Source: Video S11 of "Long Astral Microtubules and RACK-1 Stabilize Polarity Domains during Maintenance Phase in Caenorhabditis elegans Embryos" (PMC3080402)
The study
The authors deplete single proteins by feeding RNAi and film live one-cell C. elegans embryos, to ask whether microtubules, especially astral ones, have a role in keeping cortical polarity domains in place after they are set up.

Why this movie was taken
It is one of a series of RNAi treatments filmed in the same triple-labelled strain. Here the embryo is depleted of ZYG-9, the worm homolog of CKAP5, a microtubule-associated protein needed for microtubule growth. mCherry-PAR-6 is red (in untreated embryos it marks the anterior cortex). GFP-PAR-2 (in untreated embryos, the posterior cortex) and GFP-TBB-2 (tubulin, microtubules) are both green, so they are told apart only by position and shape. Single panel, one mid-focal plane, spinning disk confocal; anterior left, posterior right. Frames are 20 s apart; recordings in this series were made from pseudocleavage through the end of cytokinesis. No clock or scale bar is visible in the frames seen.

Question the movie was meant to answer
In a ZYG-9-depleted embryo, where do the PAR-6 and PAR-2 domains and the boundaries between them lie over time, and what do the microtubules look like meanwhile?

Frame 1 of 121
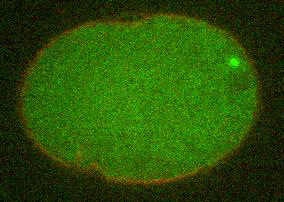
This one-cell worm embryo appears to be at the start of symmetry breaking. Normally, the sperm-derived centrosomes cue the nearby cortex. Actomyosin flow then carries PAR-6, with PAR-3 and the kinase PKC-3, toward the anterior, while PAR-2 loads onto the cleared posterior membrane. PKC-3 phosphorylates PAR-2 off the anterior cortex, and PAR-2, with PAR-1, keeps the anterior complex out of the posterior, so mutual exclusion should hold the boundary. The experiment asks whether that boundary also needs long astral microtubules: without ZYG-9, microtubules in other studies stay short and spindles form small and often misplaced.

Here, mCherry-PAR-6 still lines nearly the whole cortex, fainter and patchier around the posterior end, and no distinct GFP-PAR-2 crescent has formed. The actomyosin cortex is already contractile, shown by shallow ingressions on both flanks and PAR-6-lined folds toward the anterior. GFP-tubulin is concentrated in one compact focus close to the posterior cortex, most likely the sperm centrosomes, not yet resolved as a pair; the tubulin-poor area beside it is probably the paternal pronucleus. No long astral fibres show. That fits ZYG-9 loss, but asters are small this early anyway, and diffuse tubulin and PAR-2 fill the cytoplasm and could hide thin fibres.

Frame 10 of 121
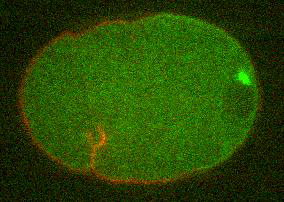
The embryo breaks symmetry over these three minutes and sets up two PAR domains, although its tubulin forms only a small focus. PAR-6 has largely left the posterior cortex, and GFP-PAR-2 now lines it as a thin rim around the posterior end. The PAR-6 edges lie near mid-embryo on one flank and somewhat further posterior on the other. Anterior-directed actomyosin flow probably carries PAR-6 away while PAR-2 loads onto the cleared membrane. In other work, centrosomal microtubules help PAR-2 load by shielding it from PKC-3, and short ones near the cortex might suffice.

Cortical contraction is strong and uneven: two PAR-6-lined folds deepen and join into one forked invagination, probably pseudocleavage, while the opposite mid-flank furrow relaxes and a shallower one appears further anterior. The deep fold lies inside the PAR-6 domain, so it does not mark the boundary.

The centrosomal focus has enlarged and elongated beside the expanding paternal pronucleus, perhaps as an unresolved pair. Its brightness dips along the way, probably from focus drift, and long astral fibres remain undetectable.

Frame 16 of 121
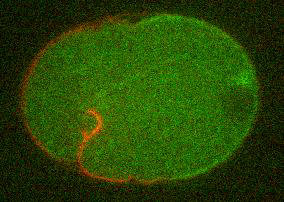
The embryo is strengthening and extending its posterior domain over these two minutes. GFP-PAR-2 brightens along both flanks. On the flank with the deep fold, PAR-6 gives way to PAR-2 further anterior than before, so the two edges are now more nearly level, around mid-embryo. A small cortical fold that appears there in PAR-6 territory shifts anteriorly and then stalls, which suggests anterior-directed actomyosin flow is still carrying PAR-6.

Contractility stays high and lopsided. The deep invagination lengthens toward the cell centre, its forked tip curling nearly into a ring before one prong shrinks to a stub, and its base ends up further anterior. The opposite indentation repeatedly reshapes but now sits at the PAR boundary, where pseudocleavage would be expected.

The centrosomal tubulin focus dims abruptly to a diffuse patch beside the still-posterior paternal pronucleus. It probably left the focal plane, so microtubule loss cannot be inferred. The PAR-2 domain grows with no long astral fibres detectable.

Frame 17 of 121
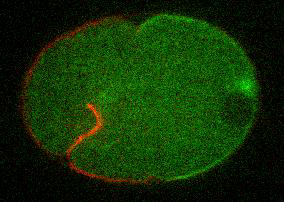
The cortex keeps contracting toward the anterior. In 20 s the mouth of the deep invagination moves anteriorly by about a twentieth of the embryo's length while its tip stays nearly in place, so the fold now slants as a smooth S and its side prong is gone. If the embryo is a typical 50 µm long, that is roughly 7 µm/min, within the range of actomyosin flow measured in other embryos, although local contraction could also drag the fold. The PAR-6/PAR-2 edge on this flank does not clearly follow; it stays near mid-embryo.

On the opposite flank, the furrow sharpens into a notch, with GFP-PAR-2 reaching its posterior lip and PAR-6 on the anterior side. This strengthens the case that it is pseudocleavage at the domain boundary.

The centrosomal tubulin focus is compact and bright again beside the posterior paternal pronucleus, which supports focus drift rather than microtubule loss. Long astral fibres are still not detectable.

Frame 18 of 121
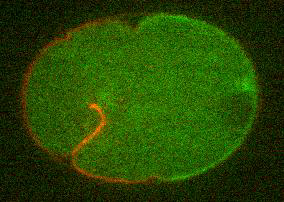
The cortex briefly stops pulling the deep fold anteriorly, while the PAR domains hold their positions. The whole PAR-6-lined invagination shifts slightly posteriorly, its mouth a little more than its tip, by about 1 µm if the embryo is 50 µm long, and its tip curls over into a hook. The egg outline does not move, so this is motion within the cell. The cortex may be recoiling elastically after a contraction, or the posterior-directed central cytoplasmic flow known from other embryos may be pushing the inner part. The reversal makes the previous step look more like pulsed local contraction than steady flow.

The PAR-6/PAR-2 edge near the fold stays at mid-embryo. On the opposite flank the pseudocleavage notch persists at the boundary, and a small new dimple appears further anterior in PAR-6 territory, so contractility continues. The centrosomal focus stays posterior beside the paternal pronucleus; it looks weaker, but overall contrast also fell. No long astral fibres are detectable.

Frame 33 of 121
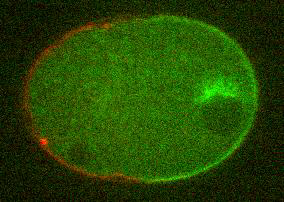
The embryo leaves its contractile phase and keeps two complementary PAR domains. The PAR-6-lined invagination straightens and shortens, then curls into a loop against the cortex. In this plane the loop briefly surrounds a tubulin-poor area, which stays in place when the loop opens within 20 s; the fold ends as a bright PAR-6 spot, probably compacted membrane. The opposite pseudocleavage notch flattens, so cortical tension has probably fallen. PAR-2 now lines the posterior half more continuously. On the fold flank the boundary moves anteriorly by nearly a tenth of embryo length, mostly while the fold shrinks, to about mid-embryo. Opposite, it stays roughly in place, with a faint stretch between the domains.

The centrosomal tubulin stays weak, then returns larger and brighter and spreads over one side of the paternal pronucleus. This probably combines refocusing with centrosome maturation and separation, though two poles are not resolved. The pronucleus enlarges and moves slightly off the posterior cortex. The microtubules look short and ragged; none visibly reaches the boundary.

The tubulin-poor area left near the anterior cortex may be the maternal pronucleus, whose migration often fails without ZYG-9 in other studies.

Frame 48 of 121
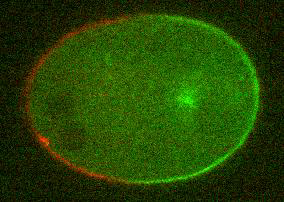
The embryo separates its centrosomes and maintains both PAR domains through the probable approach to mitosis. Centrosomal tubulin brightens, then resolves into two foci on one side of the paternal pronucleus, probably reflecting maturation and motor-driven separation. The posterior focus fades first, while the other moves anteriorly by nearly a tenth of embryo length and then dims, probably as the pair tilts out of focus. The pronucleus loses its tubulin-poor outline; envelope breakdown or the same tilt could explain this.

Two small tubulin-poor areas, not just the one noted earlier, persist near the anterior cortex. They are probably maternal pronuclei, perhaps split by the meiotic errors known in other ZYG-9-depleted embryos; staying anterior fits microtubules too short to capture them.

The cortex is now smooth. On the former fold flank, the boundary shifts anteriorly by about a twentieth of embryo length; opposite, it stays near mid-embryo as PAR-6 fills the faint gap. No astral fibres visibly reach either edge. The domains therefore stay separate at this stage without visible long asters, but that does not show that the boundaries are held in place, and fine fibres could be missed.

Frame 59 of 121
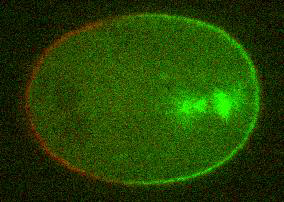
The embryo has entered mitosis and assembles a short spindle in its posterior half, while both PAR domains persist. The anterior pole dims as the optical plane drifts, seen as the whole embryo section shrinking, and returns bright within 20 s when the plane recovers, so microtubule loss is not implied. A tubulin haze then fills the site of the paternal pronucleus, consistent with envelope breakdown, and the posterior pole brightens over the next minute or so as mitotic microtubules probably accumulate. A tubulin-poor gap between the half-spindles probably marks unlabelled chromosomes. Pole spacing is about 8 µm if the embryo is 50 µm long, fitting impaired growth without ZYG-9, though tilt could shorten it. The spindle lies along the long axis, unlike the small transverse spindle seen in other embryos lacking ZYG-9 function [PMC9799973].

The anterior tubulin-poor areas fade but can still be made out, so the maternal envelopes are probably not yet open; they do not join the spindle.

The compacted PAR-6 spot disperses. PAR-6 dims and its edges recede anteriorly on both flanks, from about 40% to 30% of embryo length from the anterior end; bleaching may exaggerate this. Opposite the former fold, PAR-2 advances too, so this boundary drifts by about 7% of embryo length before any furrow appears. Astral haze stays around the poles, far from both boundaries.

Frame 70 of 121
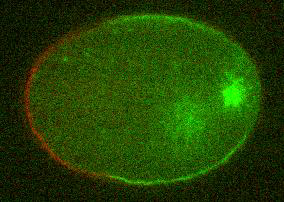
The embryo probably passes from metaphase into anaphase, with its short spindle pulled apart and turned in the posterior half. Tubulin first bridges the gap between half-spindles; the bridge is then lost as the posterior pole rounds up and moves toward the posterior cortex. The anterior pole becomes diffuse and swings toward one flank, tilting the pole axis about 30°. Spacing grows to roughly 11 µm, assuming a 50 µm embryo. Cortical dynein pulling probably contributes, though the anterior pole may also be leaving focus.

Faint tubulin clouds appear briefly near the anterior cortex, where the maternal nuclei were, then fade. This supports envelope breakdown there, with tubulin entering the nuclear space some four to five minutes after the paternal site filled. The maternal nuclei lie far from the centrosomes, whose Aurora A kinase helps time breakdown, so distance could explain the delay.

The PAR-2 domain advances on both flanks before any furrow is visible, by about 15% of embryo length opposite the swinging pole and about 9% on the other side. PAR-6 withdraws furthest opposite that pole, where the cortex flattens and briefly kinks, but brightens at the anterior end, so bleaching alone is unlikely. Renewed cortical flow could explain this. On the other flank PAR-6 and PAR-2 abut sharply. PAR-2 dims beside the posterior aster, perhaps partly through focus. No long asters visibly reach either boundary.

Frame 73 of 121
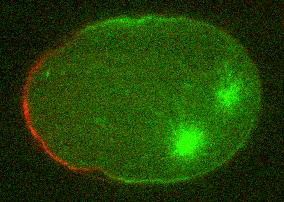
The embryo keeps elongating and rotating its spindle, probably in anaphase, while its anterior cortex contracts. The anterior pole moves toward one flank by about 6 µm in a minute (assuming a 50 µm embryo). Pole spacing widens to 14–15 µm and the axis tilts to roughly 50°, perhaps through cortical dynein pulling on short microtubules. This pole regains a bright, compact aster as the posterior one dims, so its earlier diffuseness was largely a focus effect.

On both flanks, the cortex indents near the front of the PAR-2 domain, well anterior to the spindle. This could be an early cytokinetic furrow: in other ZYG-9-depleted embryos, contractility falls at the posterior cortex near the asters, and stronger anterior-directed myosin flow drives a furrow in the anterior [PMC9799973].

On the flank away from the swinging pole, PAR-2 advances anteriorly by about a tenth of embryo length and its rim wrinkles; opposite, the boundary barely moves. PAR-6 brightens anteriorly while posterior PAR-2 fades, consistent with anterior-directed cortical flow. No astral fibres visibly reach either boundary.

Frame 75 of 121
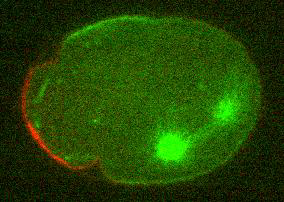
The embryo begins furrowing while its anaphase spindle still lies posteriorly. In 40 s the shallow indentations on both flanks deepen into notches, supporting the earlier reading of early cytokinesis. They lie roughly 15% and 32% of embryo length from the anterior end, far from the spindle midzone, which fits the anterior cortical contraction seen with other posterior spindles.

The furrows nearly coincide with the PAR boundaries. PAR-2 advances about 4 µm anteriorly on the flank away from the anterior pole (assuming a 50 µm embryo), whereas the opposite boundary barely moves; contraction probably carries PAR-6 and the furrow forward together. No long asters visibly reach either boundary.

The spindle lengthens to about 16 µm, and a tubulin bridge appears, probably the central spindle coming into focus. Its tilt eases to about 35° as both poles move.

A GFP rod near the anterior cortex grows from a spot to about 6 µm, with fainter spots nearby. It lies free in the cytoplasm, so it is more likely tubulin than a PAR-2-lined fold, though the shared GFP cannot settle this. Maternal chromatin may be organising acentrosomal microtubules there; if so, some assembly persists despite ZYG-9 depletion.

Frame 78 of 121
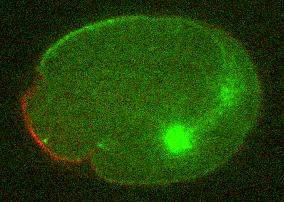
The embryo keeps contracting its anterior cortex, squeezing the PAR-6 domain into a smaller, lopsided cap while the posterior spindle swings without getting longer. Over this minute, the furrow and PAR-2 front on the flank away from the anterior pole move forward together by about 5 µm (assuming a 50 µm embryo), mostly in the first 40 s. The opposite boundary shifts only about 1–2 µm; its PAR-6-lined furrow folds inward, then partly relaxes. Neither furrow cuts steadily deeper, and none appears at the midzone. Cortical flow probably drags the boundary and contractile zone together; the domains still abut without mixing broadly.

The poles stay about 15–16 µm apart, tilt back to about 45°, and keep a curved tubulin bridge between them. The posterior aster moves about 4 µm along the rear cortex and becomes diffuse, with a faint arc beyond it. It may be flattening as late-anaphase centrosomes do, or leaving focus. No long asters visibly reach the anterior boundaries.

The rod near the maternal site lengthens to about 8 µm, then vanishes within 20 s, through disassembly or movement out of plane; small GFP spots remain.

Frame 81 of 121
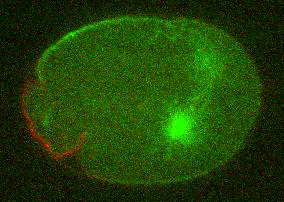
The embryo now lets one anterior furrow ingress while its spindle keeps its length and turns. On the flank nearer the bright, originally anterior pole, the PAR-6-lined furrow reaches about 4–5 µm inward (assuming a 50 µm embryo) and curls over the anterior cytoplasm. This updates the last note, when neither furrow was deepening steadily. On the other flank PAR-2 advances about another 3 µm around the anterior end, leaving PAR-6 in a small cap with a sharp edge. Anterior actomyosin contraction probably draws both boundaries along; the domains still do not mix visibly.

The poles stay about 15–16 µm apart, but their axis tilts to nearly 70° as the diffuse posterior pole sweeps about 8 µm toward the far flank, the tubulin bridge still trailing between them. Cortical pulling or cytoplasmic flow could drive this. The bright aster shrinks, through late-mitotic disassembly or focus loss. No midzone furrow or long asters reaching the boundaries are visible.

A short rod reappears near the maternal site, so movement through the focal plane may explain its earlier disappearance.

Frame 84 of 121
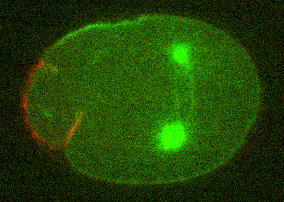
The embryo keeps its anterior furrow ingressing while the late-anaphase spindle comes to lie almost across the cell. The PAR-6-lined furrow straightens and its tip moves about 3–4 µm inward (assuming a 50 µm embryo), partly walling off an anterior lobe; its mixed signal may come from apposed PAR-6 and PAR-2 membranes too close to resolve. On the opposite flank, the boundary relaxes about 3 µm back toward the posterior as a short PAR-6-lined fold forms, so PAR-2's last advance was partly reversible.

Behind it, a notch within PAR-2 territory appears further anterior over time, then broadens, suggesting continued cortical flow or contraction. It is not at the spindle midzone.

The originally posterior pole becomes compact within 20 s and the other enlarges, so their earlier diffuseness and shrinkage were probably focus effects. Pole spacing reaches about 19 µm; the spindle elongated again or, as both poles sharpened together, levelled into the focal plane. Faint curved bundles still join the poles, but no long asters visibly reach the boundaries.

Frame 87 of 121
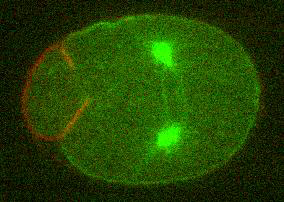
The embryo is now pinching off its anterior end from both flanks, so the short fold opposite the main furrow is probably becoming a second arm of the contraction. That fold lengthens to about 5 µm (assuming a 50 µm embryo) as its base moves about 5 µm posteriorly, widening the PAR-6 cap there. The longer furrow extends 2–3 µm inward, and the tips close from about 10 to 7 µm apart. PAR-6 remains confined to the lobe and furrow membranes, and the boundary tracks the furrows.

The spindle turns fully transverse, mainly because the originally posterior pole moves about 4 µm anteriorly. Pole spacing stays near 19 µm, so elongation has nearly stopped. Both centrosomal masses become angular, perhaps as late-mitotic asters flatten. Thin tubulin bundles still span the midzone but induce no furrow nearby, fitting asters that bias actomyosin toward the distant anterior cortex. Faint tubulin strands extend from the originally anterior pole toward the lateral cortex, but none visibly reaches either PAR boundary.

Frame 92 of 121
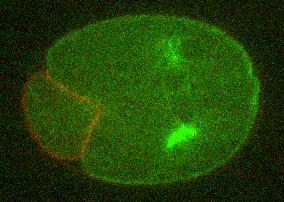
The embryo closes its anterior furrows in this plane, cutting off a small PAR-6-lined lobe by an asymmetric cleavage that has not so far engaged the spindle midzone. The tips close from about 7 to 4–5 µm over 80 s (assuming a 50 µm embryo), then meet within the last 20 s. The arm opposite the main furrow does most of the work, growing from about 6 to 14 µm; one plane cannot show whether the cells have fully separated.

The lobe also turns: its boundary slides 6–7 µm anteriorly on that arm's flank as the large PAR-2-lined cell bulges forward, and a similar distance posteriorly on the other. PAR-6 stays on the lobe and furrows, while PAR-2 brightens unevenly at the posterior cortex.

Both spindle poles remain in the large PAR-2 compartment, about 17 µm apart, with faint bundles between them. One aster flattens into a bar; the other frays and dims through disassembly or defocus. No asters visibly reach the boundaries.

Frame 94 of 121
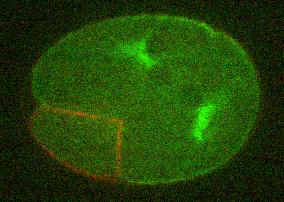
The whole embryo, cortex included, is probably turning inside its eggshell. Over 40 s, the PAR-6 lobe, the spindle and a small kink in the far posterior PAR-2 cortex all move in the same rotational sense, by about 30–40°. The lobe's outer contacts shift 8–9 µm (assuming a 50 µm embryo), so this boundary displacement is mainly rotation, not PAR-2 invading PAR-6 territory; the lobe turning in the last note was probably its start. Uneven cortical contraction or flow could supply the torque; the rotational cortical flow described in other zygotes runs at right angles to the long axis [PMC6803361], so this in-plane turn is probably something else.

The furrow tips part slightly, then meet at a right-angled corner, so the earlier closure was tentative and separation remains unproven. PAR-6 stays on the lobe and its partitions, and PAR-2 on the large cell's outer cortex.

Both poles remain in the large cell, about 18 µm apart. The originally posterior aster brightens again, so its dimming was probably defocus. A round tubulin-poor area beside it may be a reforming nucleus. Midzone bundles are no longer distinct, and no long asters visibly reach the boundaries.

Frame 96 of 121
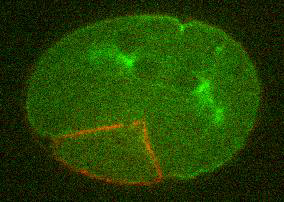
The embryo keeps turning inside its eggshell and may now be starting a second furrow. Over 40 s the lobe and spindle axis rotate about 20° more in the same sense. The lobe's outer contacts shift about 8–9 µm (assuming a 50 µm embryo), but PAR-6 stays on the lobe and its partitions and PAR-2 on the large cell's outer cortex, so the boundary again travels with the cell. A small PAR-6 gap persists near the corner of the partitions, leaving closure uncertain.

The kink in PAR-2 cortex travels with this rotation and folds into a notch about 2 µm deep, bright at its tip where membranes probably meet. It faces the space between the poles, so a late central-spindle signal could be acting: in other embryos with posterior spindles, including ZYG-9-depleted ones, a second furrow forms at the midzone and needs centralspindlin [PMC9799973]. A passive wrinkle remains possible.

The originally anterior aster's bar divides into two masses and the other stretches, perhaps through late-mitotic centrosome splitting and disassembly. No long asters visibly reach the PAR boundaries.

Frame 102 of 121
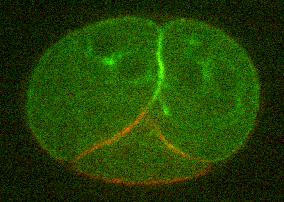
The embryo drives a second furrow between its two spindle poles and divides the large PAR-2 cell, which rules out a passive wrinkle. The PAR-2-lined notch deepens from about 2 to 10 µm over 100 s (assuming a 50 µm embryo), accelerating. In the last 20 s it spans the remaining gap and meets the apex of the PAR-6 lobe. Central-spindle signalling probably drives it, giving two-step cleavage as in other zyg-9(RNAi) embryos.

Both new faces appear to carry PAR-2, while PAR-6 stays on the lobe and its partitions. A short GFP segment grows beside the apex before the furrow arrives, perhaps a PAR-2 membrane fold or midzone tubulin. PAR-6 is missing next to it, so the lobe may still be open there.

Rotation slows as the furrow deepens. The originally anterior aster's two masses move apart, then fade, fitting centrosome splitting and mitotic exit. Tubulin-poor areas on both sides of the furrow are probably reforming nuclei. No long asters visibly reach the boundaries.

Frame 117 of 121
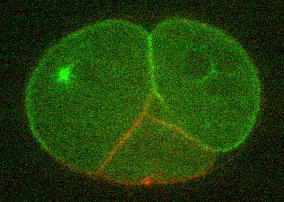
The embryo keeps its three compartments for five minutes, and one PAR-2 daughter probably prepares its next mitosis. In that cell, two tubulin masses wedged between tubulin-poor areas come together and brighten, then a compact aster sits about 8 µm nearer the lateral cortex (assuming a 50 µm embryo). Centrosome maturation and cortical pulling could explain this, though focus shift probably contributes, since the nuclei vanish too. The other daughter keeps two tubulin-poor areas with a thin branched tubulin bundle between them; paired nuclei would fit faulty chromosome segregation.

The furrow tip forks around a small cytoplasm-filled pocket above the lobe's apex, which then narrows to a sliver. The earlier GFP segment becomes one prong, so it was probably PAR-2 membrane rather than midzone tubulin.

PAR-2 strengthens on both daughters' outer cortex while PAR-6 stays mainly on the lobe and its partitions. One lobe contact slides about 6 µm, leaving faint PAR-6 beside it. Slow rotation and lobe rounding probably move the boundaries; no long asters visibly reach them.

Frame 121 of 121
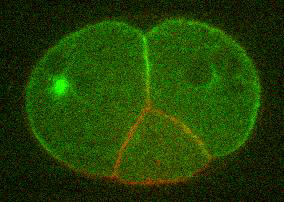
The embryo completes its partitions in this plane and keeps PAR-6 and PAR-2 in their compartments to the end. Within about 40 s the fork above the lobe closes, leaving a clean three-way junction, probably as membranes zip together and cortical tension balances there. PAR-6 lines the lobe and both its partitions, blending with PAR-2 only where the partition between the PAR-2 daughters meets the apex. One lobe contact slides another 3–4 µm inward (assuming a 50 µm embryo), leaving faint PAR-6 on the neighbouring cell's cortex, so lobe rounding rather than PAR-2 invasion best explains it.

In one daughter, the aster becomes rounder and brighter and moves about 2 µm, consistent with centrosome maturation before mitosis, though focus may contribute. The other daughter's branched bundle fades to an arc beside persistent nucleus-like areas, so the two probably cycle out of step.

No long asters reach the boundaries. Two things should be kept apart here. The domains never mixed broadly, so separating PAR-6 from PAR-2 does not visibly need long asters. Their boundaries, however, did not hold position: they drifted anteriorly before and during the anterior contraction, leaving PAR-6 in a small cell. Long asters may therefore help place the boundary, directly or by keeping the spindle and contractility centred, and short or fine microtubules remain possible contributors.

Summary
The embryo forms PAR-6 and PAR-2 domains, normally kept apart by mutual exclusion (PKC-3 removes PAR-2; PAR-2 and PAR-1 exclude the anterior complex) and probably positioned here by actomyosin flow. PAR-6 lines most of the cortex at 0:00. By 3:00 PAR-2 occupies the cleared posterior; by 10:40 contractile folds have relaxed and both boundaries lie near mid-embryo. Centrosomal tubulin grows posteriorly, and a short spindle appears by about 19:20. It elongates and swings transverse by 28:40, while anterior nucleus-like areas, probably maternal, never join it. The PAR-2 front drifts forward before anaphase and faster through it; from about 24:00 the anterior cortex contracts, squeezing PAR-6 into a cap that furrows partition off in this plane by 30:20. The embryo then probably rotates inside its eggshell, carrying its domains. A second furrow between the spindle poles divides the large PAR-2 compartment by 33:40. At 40:00 one PAR-6-lined and two PAR-2-lined compartments meet at a three-way junction.

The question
PAR-6 stays anterior and PAR-2 posterior, but the boundaries do not stay put. They lie near mid-embryo (frame 33), drift unequally forward to about 46% and 42% of embryo length from the anterior end (59) and 31–33% (70), then to roughly 15% and 32% (75), and afterwards follow the furrows (87–92) and embryo rotation (92–102). In the control movie of this series, the PAR-6 edge stays at about 35–50% through anaphase and ends near 60%, at the furrow. PAR-6 ends here on the lobe and its partitions, PAR-2 on the two daughters, with limited overlap at partitions and faint PAR-6 beside one contact (121). Microtubules form compact or ragged asters and a short posterior spindle; astral tubulin fades into cytoplasm within about 5–6 µm of a pole, against 10 µm or more in the control, where fibres can be seen. So long asters look dispensable for keeping the two domains apart, but boundary position is unstable without them. The movie cannot say whether short asters act directly or through the posterior spindle and the anterior contraction: in the dnc-2(RNAi) movie, with large asters, PAR-6 also retreats on one flank. It is one embryo per treatment, and fine microtubules could be hidden.

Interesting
First, the anterior furrows ingress far from the spindle, followed by a furrow between its poles (frames 75–102). Posterior asters may bias contractility anteriorly before central-spindle signalling acts; both furrows are known from other ZYG-9-depleted embryos [PMC9799973]. The sequence is clear; the mechanism is probable. Imaging myosin while depleting SPD-1, or laser-cutting the midzone, would test it.

Second, the lobe, spindle and PAR-2 cortex turn together during cytokinesis (92–102). Unbalanced cortical contraction may turn the whole cell. I am fairly sure of the rotation, not its cause. Volumetric imaging with cortical myosin and yolk tracking, then temperature-sensitive NMY-2 inactivation after rotation begins, would help; handedness needs several embryos.

Third, a GFP rod, probably tubulin, forms near the anterior, probably maternal, nuclei (74–82), separate from the spindle. Tubulin enters these nuclei (63–66) minutes after the paternal site. Maternal chromatin may organise microtubules without centrosomes, leaving its genome outside the spindle. Confidence is moderate for the rod being microtubules and low for its source. Histone and centrosome markers would identify it; KLP-15/16 depletion would test whether meiotic-type assembly contributes.

